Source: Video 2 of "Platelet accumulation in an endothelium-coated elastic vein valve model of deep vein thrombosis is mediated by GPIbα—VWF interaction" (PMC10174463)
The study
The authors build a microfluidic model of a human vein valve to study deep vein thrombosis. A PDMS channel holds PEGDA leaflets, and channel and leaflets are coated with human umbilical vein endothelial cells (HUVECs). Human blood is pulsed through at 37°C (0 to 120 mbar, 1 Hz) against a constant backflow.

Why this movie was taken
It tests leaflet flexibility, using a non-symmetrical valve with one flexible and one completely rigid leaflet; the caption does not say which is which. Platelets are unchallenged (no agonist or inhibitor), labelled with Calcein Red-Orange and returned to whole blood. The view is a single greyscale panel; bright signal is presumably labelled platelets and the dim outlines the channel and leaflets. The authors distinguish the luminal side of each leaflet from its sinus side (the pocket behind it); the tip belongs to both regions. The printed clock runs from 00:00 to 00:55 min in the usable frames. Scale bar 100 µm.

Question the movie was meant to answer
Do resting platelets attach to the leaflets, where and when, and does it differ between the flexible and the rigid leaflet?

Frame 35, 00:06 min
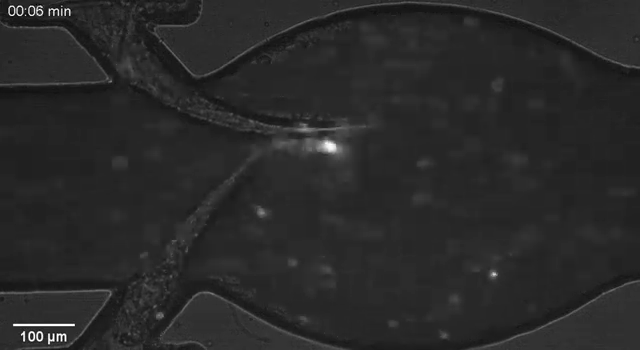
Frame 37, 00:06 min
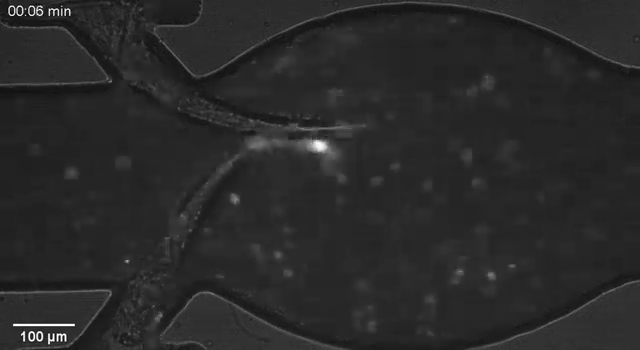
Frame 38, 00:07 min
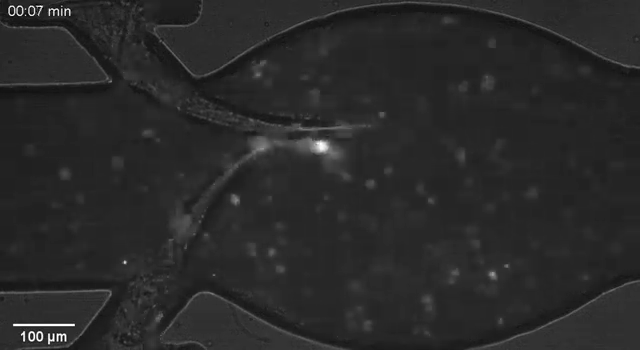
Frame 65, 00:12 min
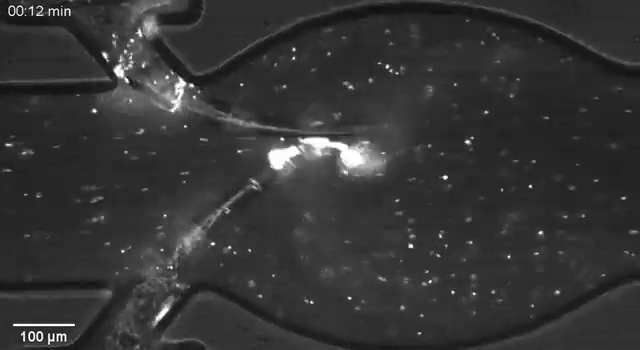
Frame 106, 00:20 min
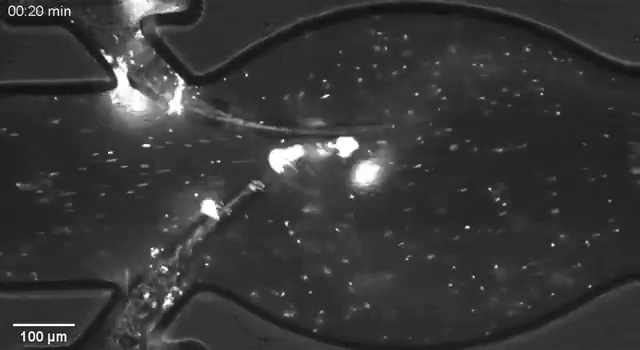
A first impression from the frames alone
A platelet ball is held across a dark gap by an unseen extensible link. Seen: the ball is separated from the tip deposit by an unlabelled gap at frames 50, 92, 117 and 134, yet returns on each closure for about nine pulses spread over two recordings. In the jet (frames 92 and 134) it sits just beyond the rigid tip. Inference: an unlabelled elastic strand (von Willebrand factor, fibrin, or membrane tethers pulled from platelets) holds it. The strand may also reach the rigid tip, or the ball may be connected through platelets above or below focus. A stretchable link in unchallenged blood would be the structural weak point that sets when an embolus leaves.

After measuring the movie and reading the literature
Platelet ball stays leashed beyond a valve tip
In one movie of a model vein valve, a clump of labelled platelets beyond the flexible leaflet's tip keeps its place in nine of nine successive forward jets, 20-29 micrometres from the tip deposit, so something probably holds it, but what holds it and whether that stretches were not tested.

What the link is made of, and whether it stretches, cannot be tested in this movie: there is no depth stack, no strand label and no trustworthy clock. What can be tested is whether one ball of platelets is held, and it probably is.

The ball lies beyond the flexible leaflet's tip through two recordings. In 9 of 9 forward jets it stands off the tip deposit, by 20-21 um in five and 27-29 um in four, and its centre repeats within about 2 px in each recording. Between the two frames of each jet its image is nearly unchanged (correlation 0.93-0.99) while the blood just downstream is replaced (at most 0.45). At each closure it goes back with the flexible tip. One measurement cuts the other way: a loose clump lingered for 13 frames in the sheltered upper sinus without a known tether. When the jet reached it, it was swept away within a frame. The ball sits in the jet's path, so I keep the leash at about 90%.

The gap is dark, but dark means only no labelled platelet seen in focus. Unlabelled platelets and red cells are present and the channel is 120 um deep. In the closed phase of recording 1 the ball is blurred beside a sharp tip, and in recording 2 it is blurrier than the tip even in the jet. Against an out-of-focus bridge, in the recording 1 jets both bodies are sharp and the gap is still dark. The halo test finds no bridge in one usable phase, without a positive control. In S3 the leaflet image runs close beneath a similar gap, and in S5 the link is visibly platelets, so continuity through cells or leaflet is my first choice at about 60%, a molecular strand about 20%.

Stretch is not shown. The gap is constant in the jets of each recording, 19-24 um in closing frames of recording 2 but mostly small or absent in closing frames of recording 1, and often zero at rest. A slack or hinged leash of fixed length would do this too. The loss falls at a splice.

Similar satellites appear by eye in 2 of 5 other movies. The paper's text, read in full, does not describe the ball; Figure 2B shows a distal mass with a gap at 3 and 5 min, and Supplementary Figures S1 and S2 do not address it. The group's earlier chip reports tip aggregates that grow and detach. What is new is small: one ball, one valve, nine pulses.

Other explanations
1. Unlabelled molecular strand (VWF, fibrin, platelet tether), about 20%. For: dark gap between two sharp bodies in 5 of 5 recording 1 jets; the paper finds that a GPIb-VWF blocker abolishes deposits and S6 has none. Against: the blocker removes everything, so it does not test the link; citrated blood and no agonist disfavour fibrin; no strand seen after stretching or stacking.
2. Anchored to the rigid tip, alone, about 5%; a second contact there is possible. For: the ball reaches the rigid tip's image in the jet; a spot sits near there in frames 1-11 and after the ball has gone. Against: the ball travels about 70 px with the flexible tip; distance to the rigid tip would go from about 29 to about 77 px (rough, positions partly read by eye).
3. No link: trapped or re-captured each pulse, about 10%. For: the loose clump lingered in the sinus; the ball touches the deposit in many closed frames. Against: 9 of 9 jets hold it in the jet's path, where the loose clump was swept off.
4. Artefact, below 5%. The gap is unsaturated; blood differs between adjacent jet frames, so they are not duplicates.

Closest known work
Opened: PMC7497694 (passages), nearest: the same group's earlier valve chip, where platelet aggregates grow at stiff leaflet tips and detach (93 s in one case), adhesion described as weak. Same: tip growth and release. Different: no gap or leash in the passages read. PMC10174463 (source, opened): Figure 2B shows a distal mass with and without a gap. Left as new: only the description of one ball held across a gap over nine pulses. Not opened, leads only: PMC8652131 and PMC6053440 (VWF strings capturing platelets or red cells), PMC12520524 (fatigue rupture of fibrin clots). Platelet membrane tethers are known from memory; the search gave no direct test.

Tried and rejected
Looped frames: only attached features recur with phase. Hidden labelled bridge by halo subtraction: none in the recording 2 jet; unusable elsewhere, no positive control. Strand by contrast stretch and median stacks: none. Streak length as a flow measure: failed, replaced by frame-to-frame correlation. Spring fit: not made, timing unreliable. A consistent focus swing: seen in recording 1 only, not in recording 2. Release: hidden by the splice; identity of the clump in the sinus from frame 142 with the ball is inferred. My first draft used the loose clump's single jump as the comparator; its long lingering before that cuts against it and is now reported.

